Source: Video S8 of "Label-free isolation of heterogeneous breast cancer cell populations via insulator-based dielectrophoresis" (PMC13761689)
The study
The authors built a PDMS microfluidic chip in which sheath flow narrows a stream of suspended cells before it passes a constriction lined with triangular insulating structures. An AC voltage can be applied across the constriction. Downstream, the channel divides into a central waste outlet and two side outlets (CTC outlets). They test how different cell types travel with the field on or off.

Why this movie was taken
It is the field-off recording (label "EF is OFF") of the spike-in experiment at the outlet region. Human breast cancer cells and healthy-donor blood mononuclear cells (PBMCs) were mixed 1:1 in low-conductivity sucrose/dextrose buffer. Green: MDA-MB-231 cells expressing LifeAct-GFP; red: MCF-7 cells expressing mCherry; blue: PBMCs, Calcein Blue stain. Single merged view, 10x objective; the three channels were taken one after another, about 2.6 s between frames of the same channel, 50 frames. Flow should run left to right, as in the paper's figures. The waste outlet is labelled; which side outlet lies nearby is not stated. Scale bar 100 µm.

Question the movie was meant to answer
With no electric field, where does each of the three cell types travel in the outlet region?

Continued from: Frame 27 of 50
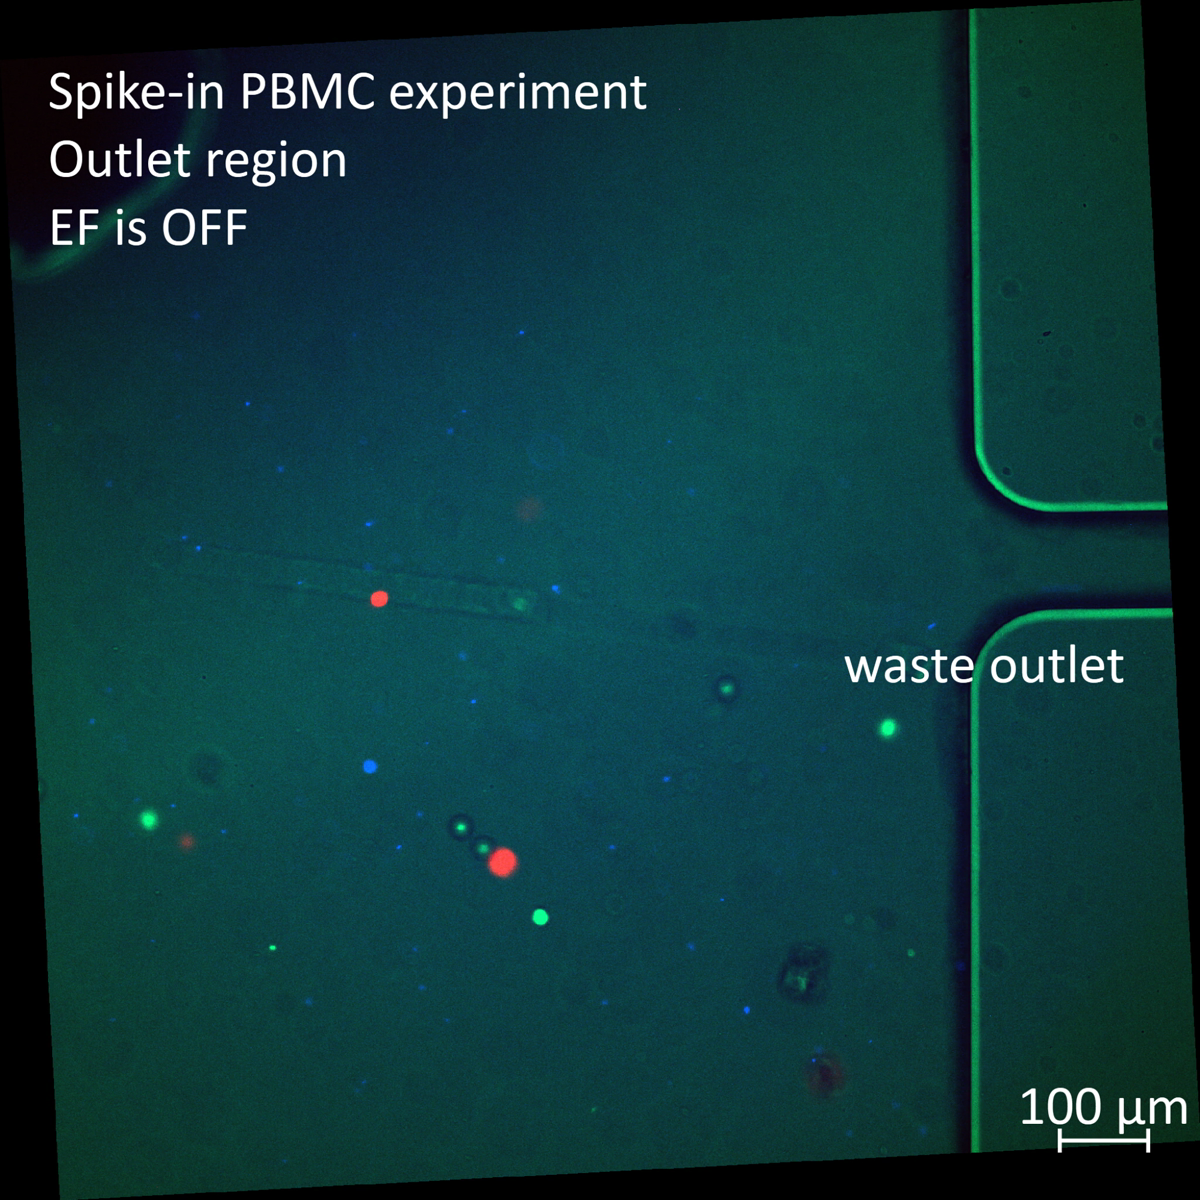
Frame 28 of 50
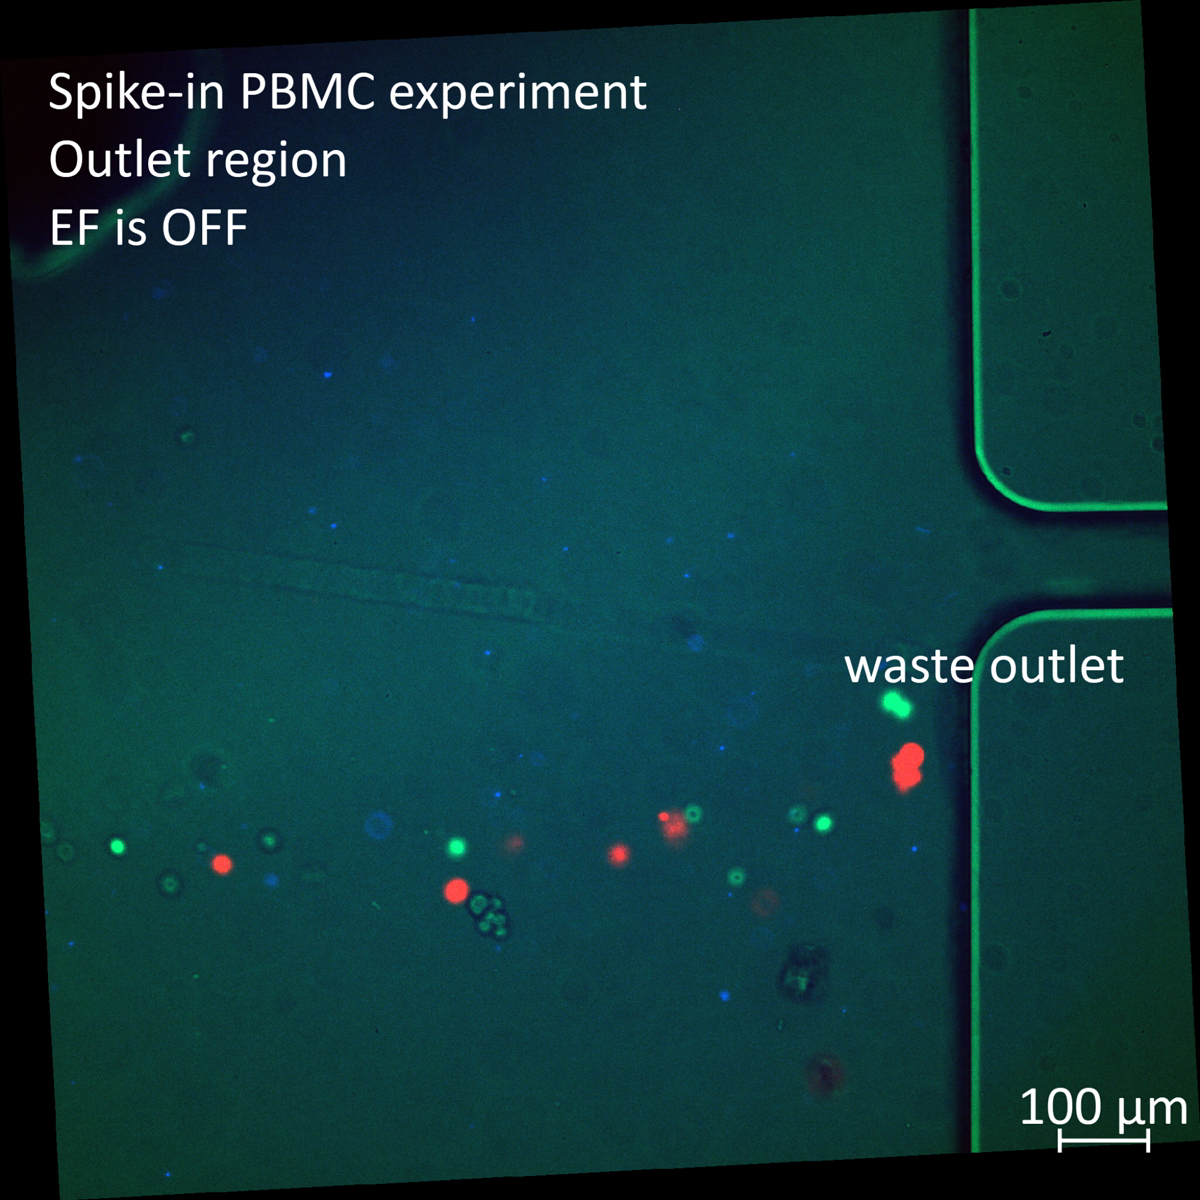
With no field acting, flow has brought another dense mixed batch, and most carcinoma cells are back in the usual band bending toward the waste mouth. The cells on or near the outlet axis are gone, so the wider scatter I described was a brief fluctuation; one faint GFP-channel cell still lies far upstream on the opposite side.

Aggregates share this path with single cells. A two-lobed MDA-MB-231 body, probably an adhering pair or a cell late in division, lies closest to the mouth. An MCF-7 clump of perhaps three cells, about 50 µm long, lies beside it, and a dark-rimmed cluster of about six cells follows upstream. Drag carries clumps and singles along similar streamlines here, whereas dielectrophoretic force would depend strongly on size.

A second broad GFP-channel streak lies inside the waste channel, on nearly the same line as the earlier one. It too has no dark rim and nearly as much total signal as an intense cell, so another MDA-MB-231 cell has probably entered. PBMC-like points remain spread on both sides of the axis, with defocused rings also within the carcinoma band.

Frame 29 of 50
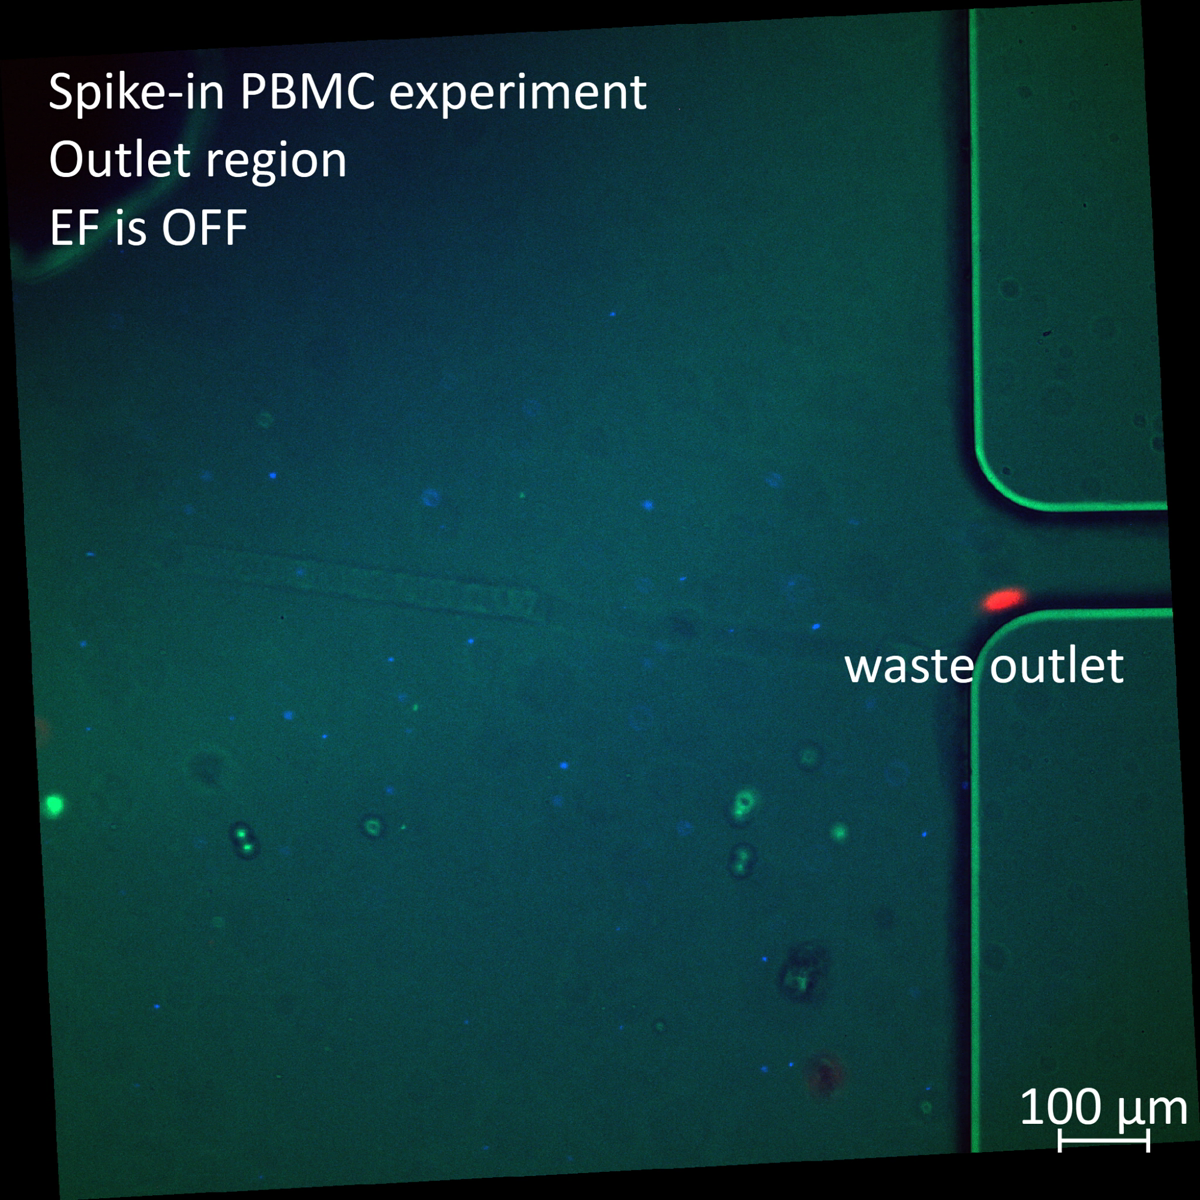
Flow is now carrying an MCF-7 body into the waste outlet, the clearest carcinoma entry so far. The mCherry-positive body lies at the mouth, close to the wall on the band's side, on the route taken by the earlier mCherry smear and the two bright GFP-channel streaks. This fits laminar flow, where streams keep their order: cells approaching from one side of the axis should enter along that side. Both carcinoma lines therefore probably use one entry path. Its shape, roughly 45 by 20 µm and tilted along the bend into the channel, is probably a motion streak as flow accelerates, though a doublet turned along the flow is possible. It need not be the clump just outside the mouth before; at my earlier speeds, a cell from farther upstream could also have arrived.

The rest of the dense batch has cleared, including the six-cell cluster, though its exit was not seen. The sparse arrivals are almost all GFP-channel cells, among them dark-rimmed pairs and one intense MDA-MB-231 candidate far upstream. PBMC-like points remain on both sides of the axis, so the outlet taken by most of them is still unresolved.

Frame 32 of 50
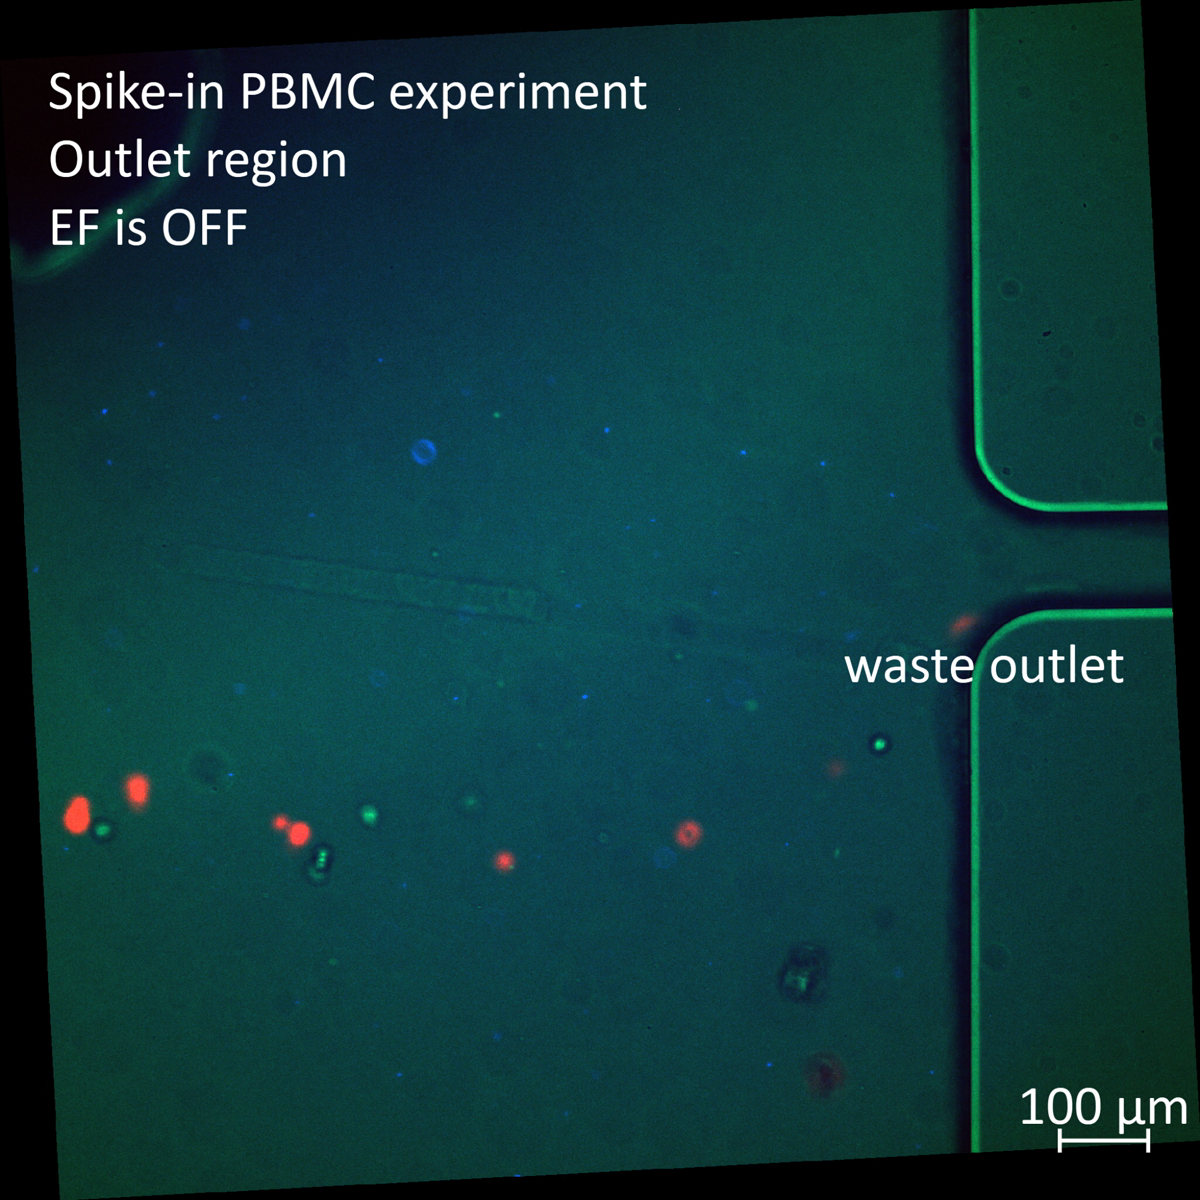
Flow is sending a new train, now dominated by MCF-7 cells, along the same converging path. After two sparse frames, about eight mCherry-positive bodies and several GFP-channel cells trace the curve from far upstream to the waste mouth. At its lip, on the band's side, a faint elongated MCF-7 body follows the route of the earlier entry; its dim signal suggests defocus or low mCherry expression. Ahead of it, inside the waste channel, a thin, dark-edged GFP-channel streak marks another probable entry along the same wall, its line uncertain.

An intense MDA-MB-231 candidate in frame 29, another two frames later, and now a large MCF-7 body each came into view at nearly the same distance from the axis. Without the field, the two lines therefore share an entry streamline as well as an exit path. Midway, one dark-rimmed GFP-channel cell rode nearer the axis, so some scatter persists.

A small mCherry body touches a larger one, probably an unequal doublet or a cell with a fragment. PBMC-like points remain on both sides, including a bright defocused ring well across the axis.

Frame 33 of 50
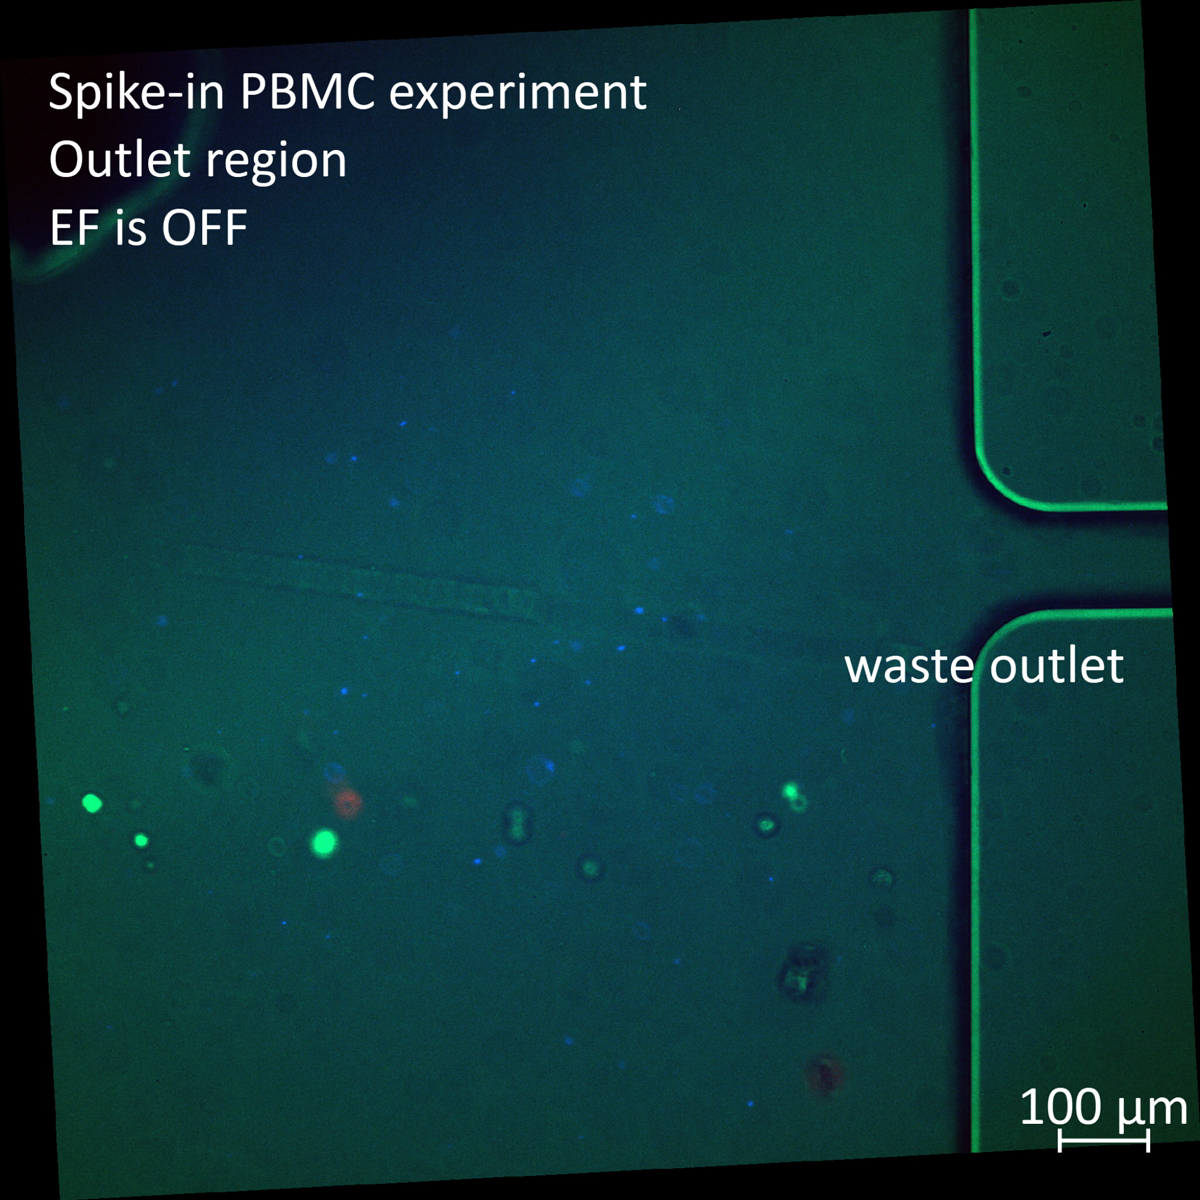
Flow has swept away the MCF-7 train and brought in a batch dominated by GFP-channel cells. Only one dim, ring-like mCherry body remains in the band, probably a defocused new arrival. If the bright MCF-7 cells farthest upstream all left by the waste mouth, they covered about 1 mm in 2.6 s, nearly 0.4 mm/s; this favours my faster estimates for well-focused cells, though their entry was not seen.

Three intense MDA-MB-231 cells now occupy nearly the same upstream lane that MCF-7 cells filled one frame earlier, strengthening the case that drag gives both lines one path without the field. Their apparent diameters differ, from about 15 to 30 µm, partly through brightness, yet they share that lane. Nearer the mouth, a close GFP-channel group sits at the bend.

More PBMC-like points and defocused rings now lie between the axis and the carcinoma band, with some inside it. One ring borders the MCF-7 body, but sequential capture leaves contact unproven.

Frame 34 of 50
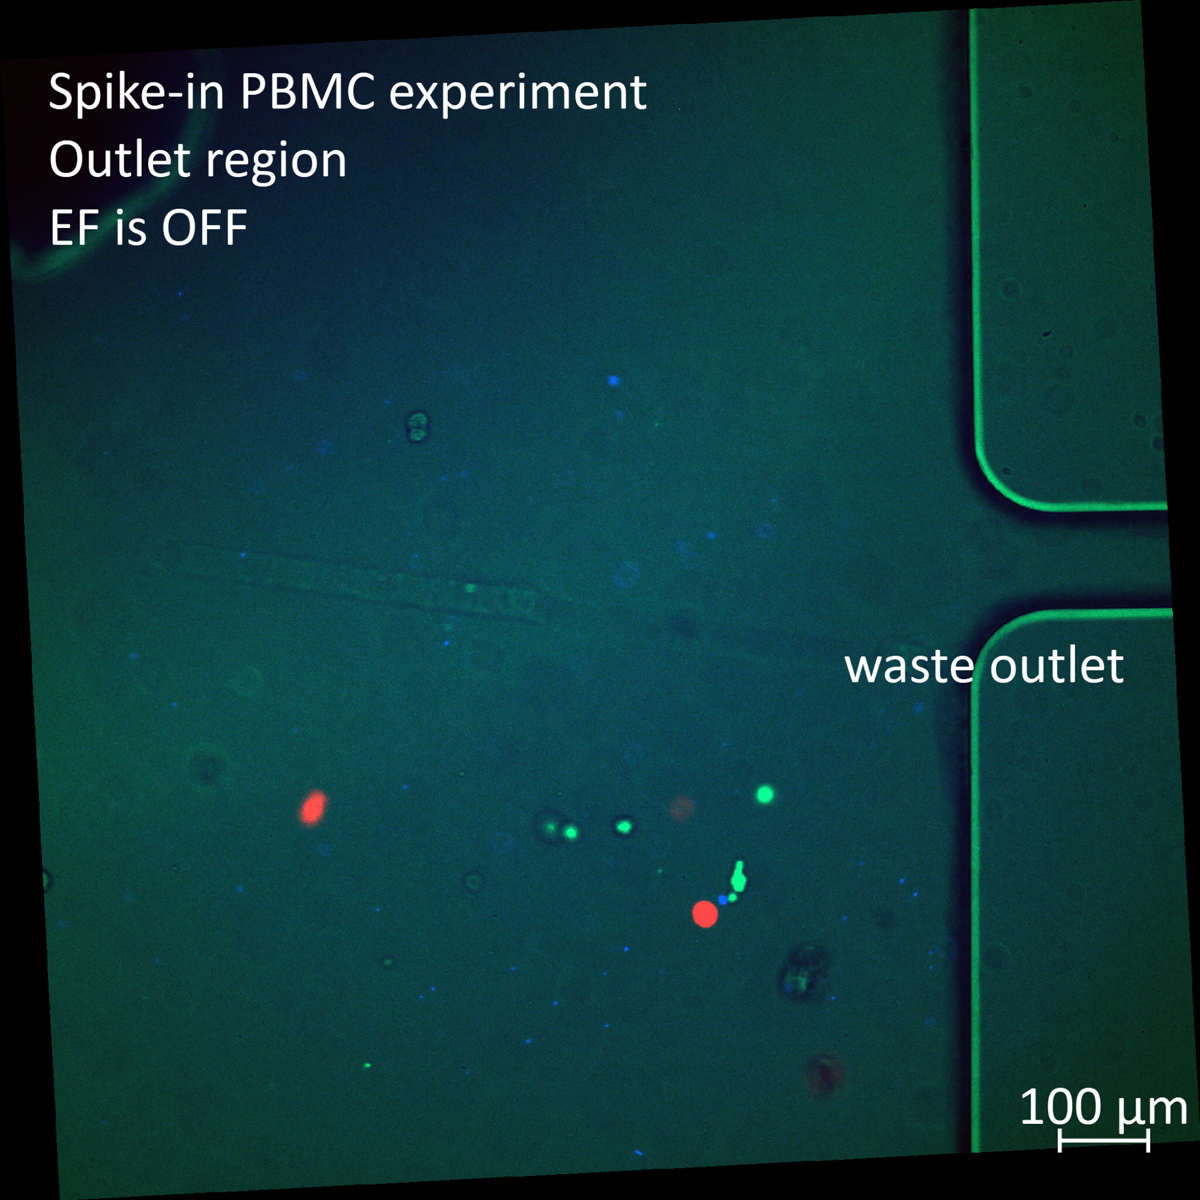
With the field off, flow has carried both carcinoma lines down the usual band together. Three intense MDA-MB-231 candidates now lie closer to the waste mouth and, from their similar order and spacing, may be the three seen upstream before; if so, they moved at about 0.2 mm/s. The dim, ring-like MCF-7 body has a possible counterpart downstream, but that one holds much less mCherry signal, so the match is doubtful. A bright MCF-7 cell farther along was absent one frame earlier; if it entered since, it covered about 0.72 mm, at least 0.28 mm/s. Speeds therefore probably differ from cell to cell, as expected if those near the floor or ceiling lag.

That large round MCF-7 cell, an irregular, lobed MDA-MB-231 body (probably a clump) and a compact Calcein-Blue spot lie almost together at the band's outer side. They could be a mixed aggregate, but sequential capture of moving cells makes chance overlap just as possible.

Focusing still leaks: a dark-rimmed GFP-channel pair rides about 150 µm across the axis, its line uncertain. PBMC-like points remain on both sides, including a bright one well across the axis, and no entry into the waste outlet is visible.

